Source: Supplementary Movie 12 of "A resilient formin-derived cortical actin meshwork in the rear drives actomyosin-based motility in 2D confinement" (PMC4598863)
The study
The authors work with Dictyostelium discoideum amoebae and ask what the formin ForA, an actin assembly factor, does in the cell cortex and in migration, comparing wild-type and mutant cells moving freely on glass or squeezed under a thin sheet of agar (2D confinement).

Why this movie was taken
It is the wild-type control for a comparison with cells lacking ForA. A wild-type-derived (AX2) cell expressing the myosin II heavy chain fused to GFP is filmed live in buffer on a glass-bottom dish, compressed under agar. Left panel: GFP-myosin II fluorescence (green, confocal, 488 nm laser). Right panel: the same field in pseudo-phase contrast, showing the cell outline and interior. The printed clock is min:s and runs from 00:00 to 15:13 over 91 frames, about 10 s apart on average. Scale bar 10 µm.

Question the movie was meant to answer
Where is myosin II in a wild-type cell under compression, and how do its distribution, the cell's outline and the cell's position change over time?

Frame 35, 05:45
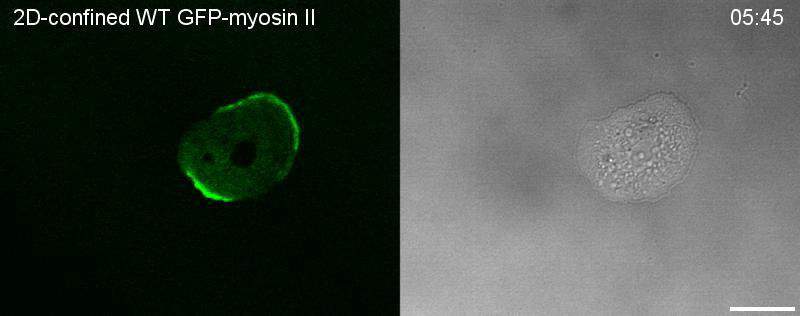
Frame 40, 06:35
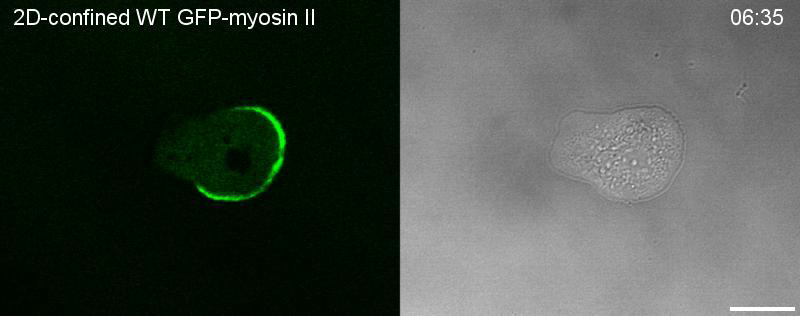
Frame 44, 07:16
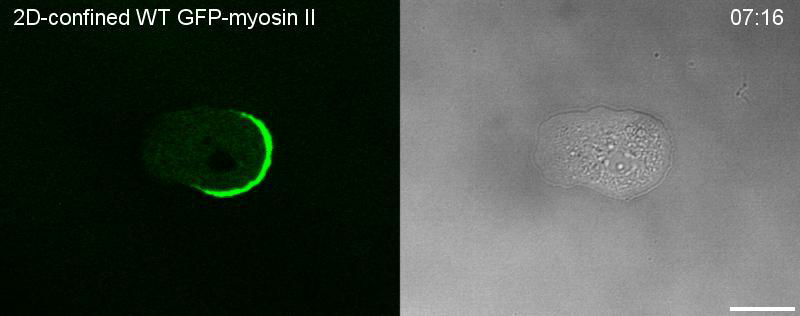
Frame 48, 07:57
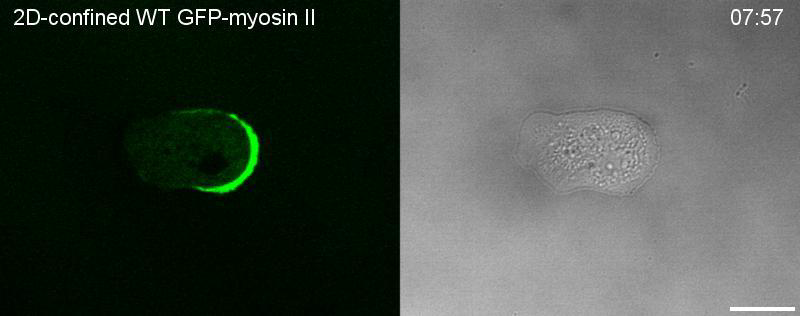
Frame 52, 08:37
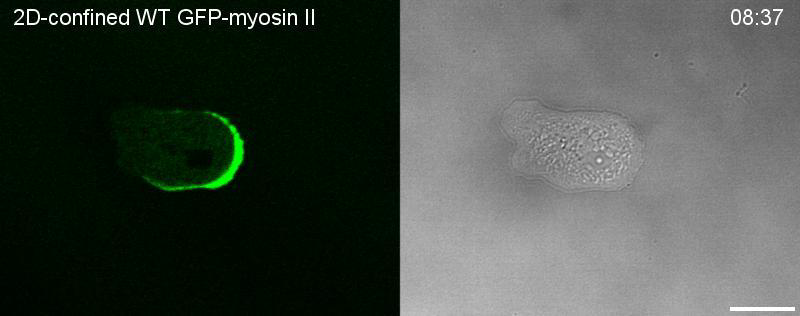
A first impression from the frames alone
The ends of the myosin II band stay nearly fixed to the glass while the rear is hauled toward them. Seen: from about 06:05 to 08:07 the strong band's end at the lobe base moves by well under about 1 µm relative to the glass, while the rear pole advances about 4 µm. The opposite end is also nearly stationary from about 06:56 to 08:07, and an end stalls again at 08:37-09:18. The band shortens and thickens between these points. Known: sliding cortical flow would be expected to move the ends, and cells in confinement can pull against adhesion or friction sites. Inference: the ends may mark where cortex is coupled to glass or agar, so the rear contracts like a purse string between two stationary points. Alternatively, assembly and disassembly at the ends happen to balance cell movement. The background predicts a rear band, not a boundary stationary in the lab frame.

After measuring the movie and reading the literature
Myosin band end stays put as rear advances
In one amoeba squeezed under agar, one end of the contractile myosin band at the back stayed in place on the glass for about two minutes while the rest of the cell moved past it, but most band ends measured in this cell and in one mutant cell did not stay still.

The tests that would decide the mechanism, a bleach mark in the band and an adhesion or traction signal, are not available, and the general form of the claim came out against it. With forward jumps allowed, only 3 of 10 WT and 2 of 10 forA- band ends had small net motion at the middle threshold; demanding that they also stay put throughout leaves 1 of 10 in each cell. By the first reader's own refutation rule, band ends do not generally stay still.

The named event survives. A Dictyostelium cell under agar pulls its rear forward with a myosin II cap. The cap's south end, at the base of the new lobe, shifts 0.2-0.9 µm over frames 37-49 (06:05-08:07), while the centroid moves 6.6 µm and the rear pole 5.7 µm. Stage drift is below 0.1 µm, and the nucleus moves about 6 µm in the same frames. A concave neck in the outline beside the end is also still until about frame 46. Then the end jumps 6-7 µm forward as weaker myosin fills in ahead.

The north end is not fixed: it recedes, then follows the cell at half to four-fifths of its speed. At frame 37 the band is two arcs, one left from the former rear. Shortening begins only at frame 43, with 4% loss of summed signal, but other shortening episodes lose or gain much more, so steady compaction is not a rule.

In the forA- cell, one south end stays within 34.0-36.6 µm over frames 42-60 while the centroid moves 6.7 µm, yet it drifts backward in the later part. One cell per genotype says nothing firm about ForA.

For the named event I think it about 55% likely that side cortex was held nearly still against glass or agar and the band end marked it. Balanced local assembly and loss is about 30%. A purse string between two anchors is about 10%, since the second end moves.

In the passages and figures I read, the source paper shows the cap, blebs and centroid speed, not band ends. The principle is known: Yumura 2025 restates that cortical actin and myosin II stay stationary relative to the substratum in moving cells, and Driscoll 2012 reports side curvature bumps stationary on the surface. Left as new is a one-sided still end followed by a forward jump under agar, clear in one WT event. This is a small new case of a known kind.

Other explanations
1) Local myosin assembly and loss that happen to balance, with no fixed cortex: about 30%. FOR: ends jump by new recruitment, go backward as bands dissolve, and are mostly not still. AGAINST: in the named event it would have to match cell speed for 2 min beside a still outline neck. 2) Purse string between two anchored points, as proposed: about 10%. FOR: one-sided hinge in overlays. AGAINST: the second end moves; adhesion and force untested. 3) Artefact: <5%. Drift <0.1 µm, four thresholds agree, nucleus, rear and front all move in the same frames. Clipping affects the fluorescence sums, not the end position. 4) Band travelling rigidly with the cell: excluded for the south end in frames 37-49 only.

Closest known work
PMC12849310 (Yumura 2025; opened, passages read), nearest: it states that previous studies showed cortical actin and myosin II filaments stay stationary relative to the substratum during cell movement, and flow rearward on detachment. Same: still cortical myosin. Differs: mostly detached cells imaged by TIRF; ends of the rear band did not appear in the passages read. PMC3305346 (Driscoll 2012; opened, passages read): curvature bumps at cell sides are stationary relative to the surface. Same: still outline neck. Differs: no myosin imaging. PMC7007555 (opened, passages): myosin recruitment under load. PMC9037949 (opened, passages): myosin clusters and blebs under agarose. PMC8666840 (abstract only): traction and actomyosin waves. PMC3575654 (primary source cited by Yumura 2025) and PMC2196877 could not be opened. Left as new: only the one-sided still end followed by a forward jump under agar, one clear WT event.

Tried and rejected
General claim that band ends stay still: rejected by the jump-allowed window test and 60 s steps. The gated tracker drops forward jumps and so favours still ends; not used alone. Constant-signal compaction as a general rule: rejected. Claim that ForA is not needed: withdrawn, one mutant cell with weak evidence. The last part of a check crashed after the needed values printed. Positive control: the nucleus moves 38.1 to 31.9 µm over frames 37-49. Window ends in a check can swap between band pieces (steps up to 17 µm), so its counts are rough.

